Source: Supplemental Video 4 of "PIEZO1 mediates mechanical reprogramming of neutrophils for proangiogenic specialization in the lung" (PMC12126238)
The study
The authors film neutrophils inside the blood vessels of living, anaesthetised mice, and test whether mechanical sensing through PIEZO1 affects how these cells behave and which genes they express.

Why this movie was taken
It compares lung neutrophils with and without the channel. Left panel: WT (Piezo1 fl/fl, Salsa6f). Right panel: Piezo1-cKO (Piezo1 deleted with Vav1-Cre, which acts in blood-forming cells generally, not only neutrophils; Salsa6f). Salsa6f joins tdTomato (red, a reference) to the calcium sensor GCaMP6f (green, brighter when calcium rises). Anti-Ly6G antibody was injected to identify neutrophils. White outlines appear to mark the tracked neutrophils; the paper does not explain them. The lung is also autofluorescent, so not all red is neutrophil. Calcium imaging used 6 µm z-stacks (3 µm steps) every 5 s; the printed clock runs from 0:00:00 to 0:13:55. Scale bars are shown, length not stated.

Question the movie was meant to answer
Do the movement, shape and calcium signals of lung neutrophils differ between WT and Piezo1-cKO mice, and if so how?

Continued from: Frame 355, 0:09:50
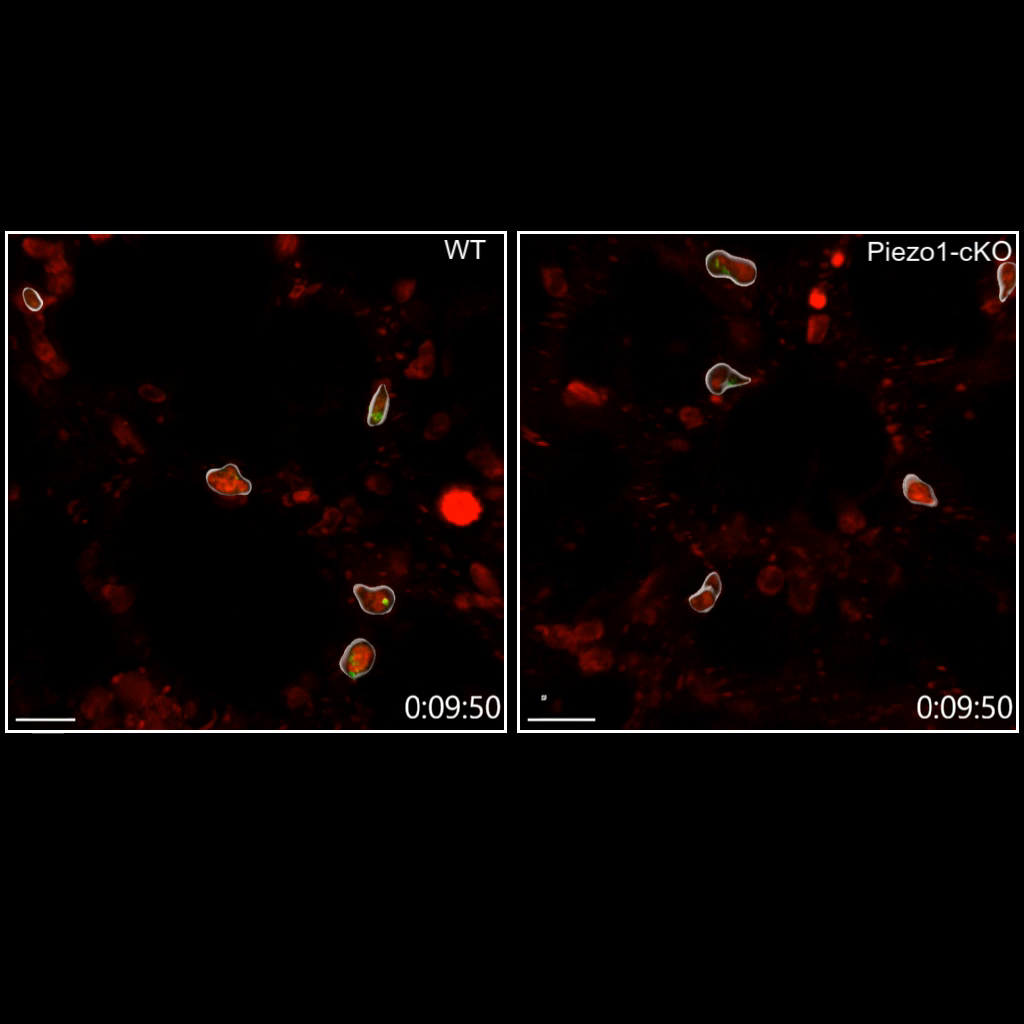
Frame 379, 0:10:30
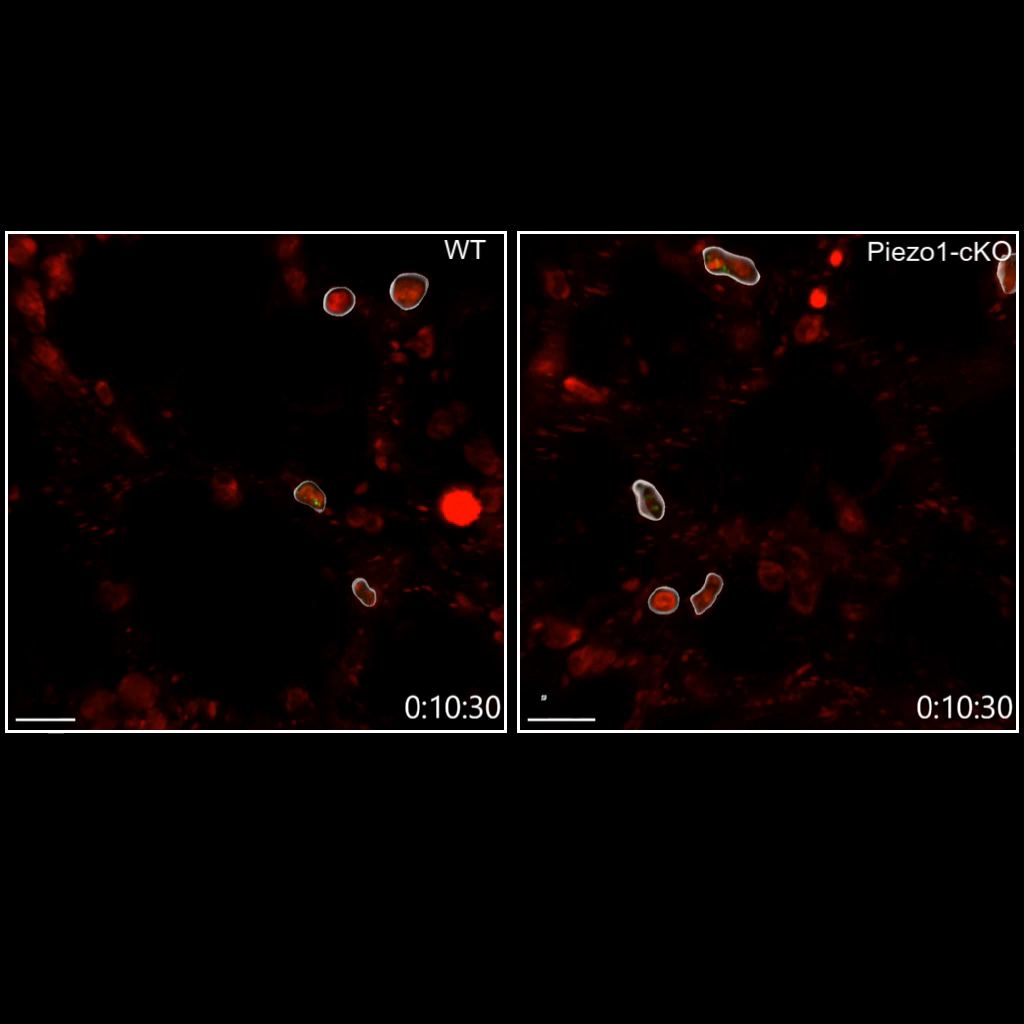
The WT mid-wall neutrophil is still signal-positive at 0:09:50 and gone five seconds later, ending the longest-lasting calcium-channel signal in the movie. Its tapered shape may mean it was slipping free into flow, although a slice shift is possible. The empty site shows nothing, but this channel is hidden wherever no neutrophil is outlined, so its loss does not show that the signal belonged to the cell.

The round WT cell stretches into two lobes by 0:09:55, reaching over the earlier lower-wall signal site, and shows strong signal there. It compacts off the site and dims at 0:10:00, slides back over it and lights again at 0:10:05, and leaves by 0:10:10. Signal therefore follows position more closely than deformation. A cell appearing along the central wall by 0:10:10 holds one-sided signal for 20 s; it may be new or the displaced mid-wall cell. The rounded cells at the top show little signal.

Without PIEZO1, the top resident keeps one-sided signal throughout, now for two minutes, without moving. The tailed cell broadens with its signal, then disappears by 0:10:00. The lower resident loses its waist and curves without a clear rise, so a large shape change again passes without a cell-wide calcium response.

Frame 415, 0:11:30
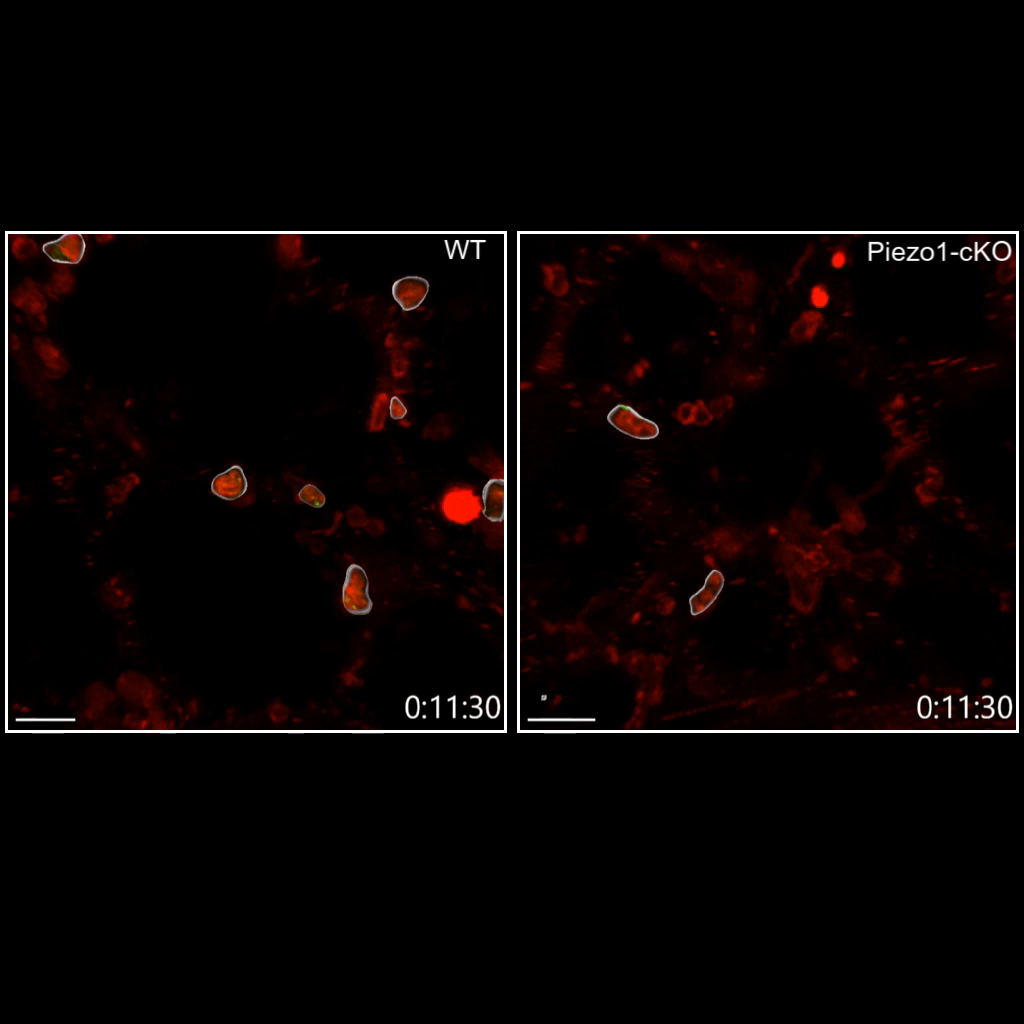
Resident neutrophils in both lungs stay lodged for long periods with mostly weak, local calcium signal. In WT, the central-wall cell keeps one-sided specks through 0:11:30. The small bent cell farther down that wall is succeeded by a larger body with specks by 0:10:40, which rounds, broadens by 0:11:00 and elongates by 0:11:20. Part of it brightens more widely for one scan at 0:11:05, while it is broad rather than squeezed, so a brief calcium rise is not timed by visible constriction. A neutrophil lodged between the two from 0:11:00 leaves by 0:11:25 without clearing the others. The upper-right resident's lower tip shows a spot at 0:11:00 to 0:11:10, at the place where the upper-right WT cell of the first minutes had its patch, another signal that recurs at a position. An upper-left arrival bends, then becomes a wedge with a small patch.

Without PIEZO1, the top resident remains through 0:11:00 with one-sided signal, then is gone by 0:11:05. The lower curved resident stays throughout without a clear rise. A tailed cell and others pass through briefly; an elongated cell lodged from 0:11:20 carries a small edge spot. Outlined cells rise to seven in WT and fall to two here, but this reverses earlier counts and probably reflects variable delivery.

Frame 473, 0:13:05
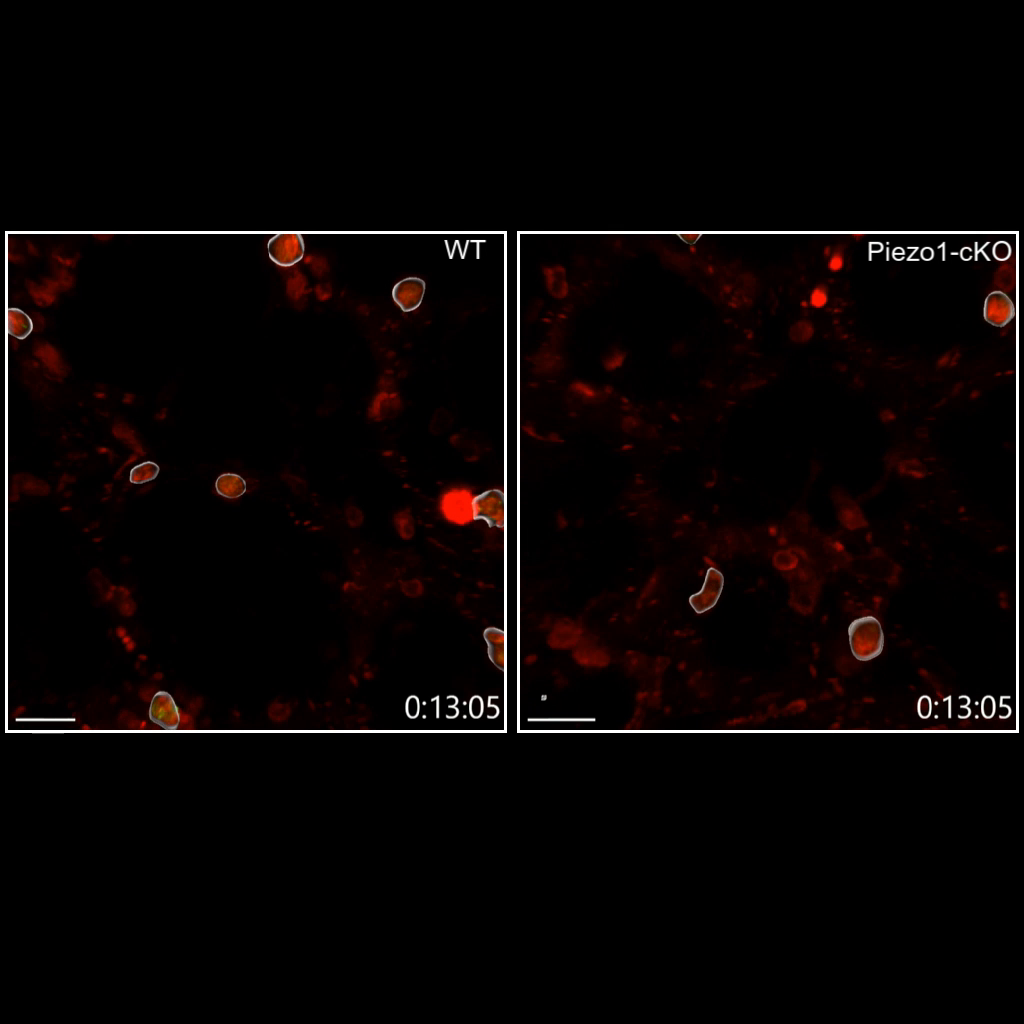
A WT neutrophil at the lower edge shows the strongest calcium of this interval. GCaMP6f-positive cells lodge there from 0:12:00, and by 0:12:50 a fuller, upright body is raised almost throughout. By 0:13:05 it has dimmed to patches without leaving. A burst of entry or store release followed by partial clearance would fit, although the earlier bodies were cut off by the field edge and may be different cells.

The central WT resident rounds and shrinks as its specks fade, so here calcium and deformation may ease together. Its smaller neighbour keeps specks until 0:12:35, then leaves by 0:12:50. The upper-right WT cell stays lodged with little signal.

Without PIEZO1, the curved resident narrows at its upper end by 0:12:35, then broadens again without a clear calcium rise. Upper-wall arrivals, one tailed, carry weak specks, while a cell lodged lower down from 0:12:15 stays nearly calcium-silent. Lodging and reshaping remain channel-independent; the stronger WT rise is again a single-cell event.

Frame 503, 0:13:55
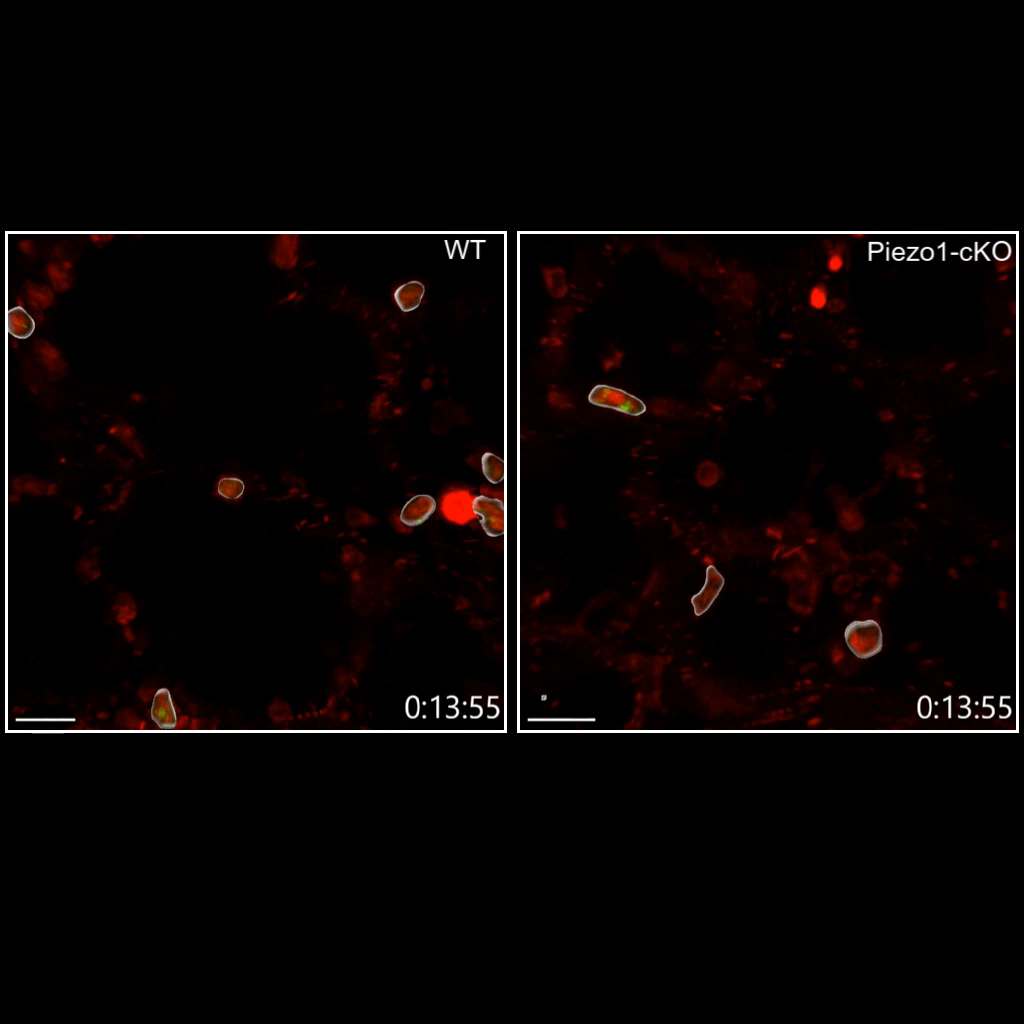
At the end of the movie, a neutrophil without PIEZO1 lodges along the upper-left wall by 0:13:10, shortens briefly, then lengthens by 0:13:30. It shows a clear patch toward one end through 0:13:55, but at the same place in the wall as the patch in the elongated arrival of 0:07:30. The signal keeps its place while the cell reshapes, so a fixed tight spot or autofluorescent wall tissue explains it as well as sustained calcium. The curved resident bends and narrows slightly without a strong rise, the lower cell remains nearly calcium-silent, and other arrivals pass through within a scan or two.

In WT, the lower-edge neutrophil keeps patchy calcium as its upper end tapers. A newcomer presses against the right-edge resident by 0:13:15, separates by 0:13:30 and stays, with only weak specks in either cell.

Across the movie, neutrophils lodge, deform and move with or without PIEZO1. Long-lasting local signals recur at fixed places in both lungs and are poor evidence of calcium. Brief cell-wide rises are better evidence; they occur in both, with higher peaks in WT. Any effect of PIEZO1 therefore looks like one of degree, needing per-cell GCaMP6f/tdTomato measurements, with tissue background removed, across several mice.

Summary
Neutrophils travel through lung capillaries often narrower than themselves, so they deform, lodge and release repeatedly. In both lungs some cells stayed for minutes, including a Piezo1-cKO resident held from 0:03:25 to the end, while others came and went within 5-20 s, too abruptly for typical crawling; blood flow or movement out of the thin slice would explain this. Lodged cells bent, became waisted or lobed, and rounded up again.

The calcium channel shows two kinds of signal. Brief cell-wide rises, mostly one or two scans long, occur in both genotypes: Piezo1-cKO at 0:01:35, 0:03:30, 0:08:35 and 0:09:10, and WT at 0:04:15, 0:07:05, 0:08:10 and 0:12:50. Small local signals last for minutes but stay at fixed places in the tissue. The WT mid-wall band, present from 0:00:00 to 0:09:50, kept its position while bodies reshaped and exchanged over it, and other sites lit in different cells minutes apart. This channel is shown only inside the outlines, so autofluorescent wall tissue, or tight spots that raise calcium in each cell, could explain them.

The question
The movie answers partly. Movement and shape show no consistent difference: neutrophils lodge, reshape and pass through in both lungs (0:04:10, 0:06:25), and counts fluctuate too much to compare retention. Local signal is more common in WT, especially in the first five minutes, but because it follows place rather than cell it cannot be credited to PIEZO1. Cell-wide rises need not involve PIEZO1. They peaked near 0.5 in GCaMP6f/tdTomato ratio without it and reached about 0.8-0.9 in two WT cells (0:07:05, 0:12:50); the typical ratio was also higher in WT (about 0.29 against 0.23). That fits PIEZO1 adding to calcium entry, as does other work in inflamed lung, where neutrophil deformation was coupled to calcium rises and a mechanosensitive-channel blocker reduced this [PMC13419584]. However, there is one field per genotype, matched display settings are not stated, and Vav1-Cre deletion in other blood cells could contribute. Gene expression is not tested here.

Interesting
1. Local signal belongs to places, not cells. The mid-wall site was positive in 82 of 83 scans in which a neutrophil clearly covered it, and an upper-left WT site lit in successive cells at 0:01:40, 0:06:10 and 0:07:15. Very sure of the position; autofluorescent fibres seem likelier than tight spots, moderately sure. Test by showing the calcium channel without the outlines, in reporter-free mice and with labelled vessel walls.

2. One Piezo1-cKO resident flashed cell-wide at 0:08:35 and 0:09:10, and a cell at its site did so at 0:03:30, without clear shape change. Stores or other channels could drive repeated rises. Sure of the rises, unsure of the source. Test with store-release and channel blockers and faster imaging.

3. Groups of neutrophils clear or arrive almost together (Piezo1-cKO 0:07:35; WT 0:09:20) while surrounding tissue looks unchanged. Local flow may switch between capillary segments, releasing lodged cells. Moderate confidence. Test with labelled plasma or red cells, larger volumes and breathing and cardiac recordings.

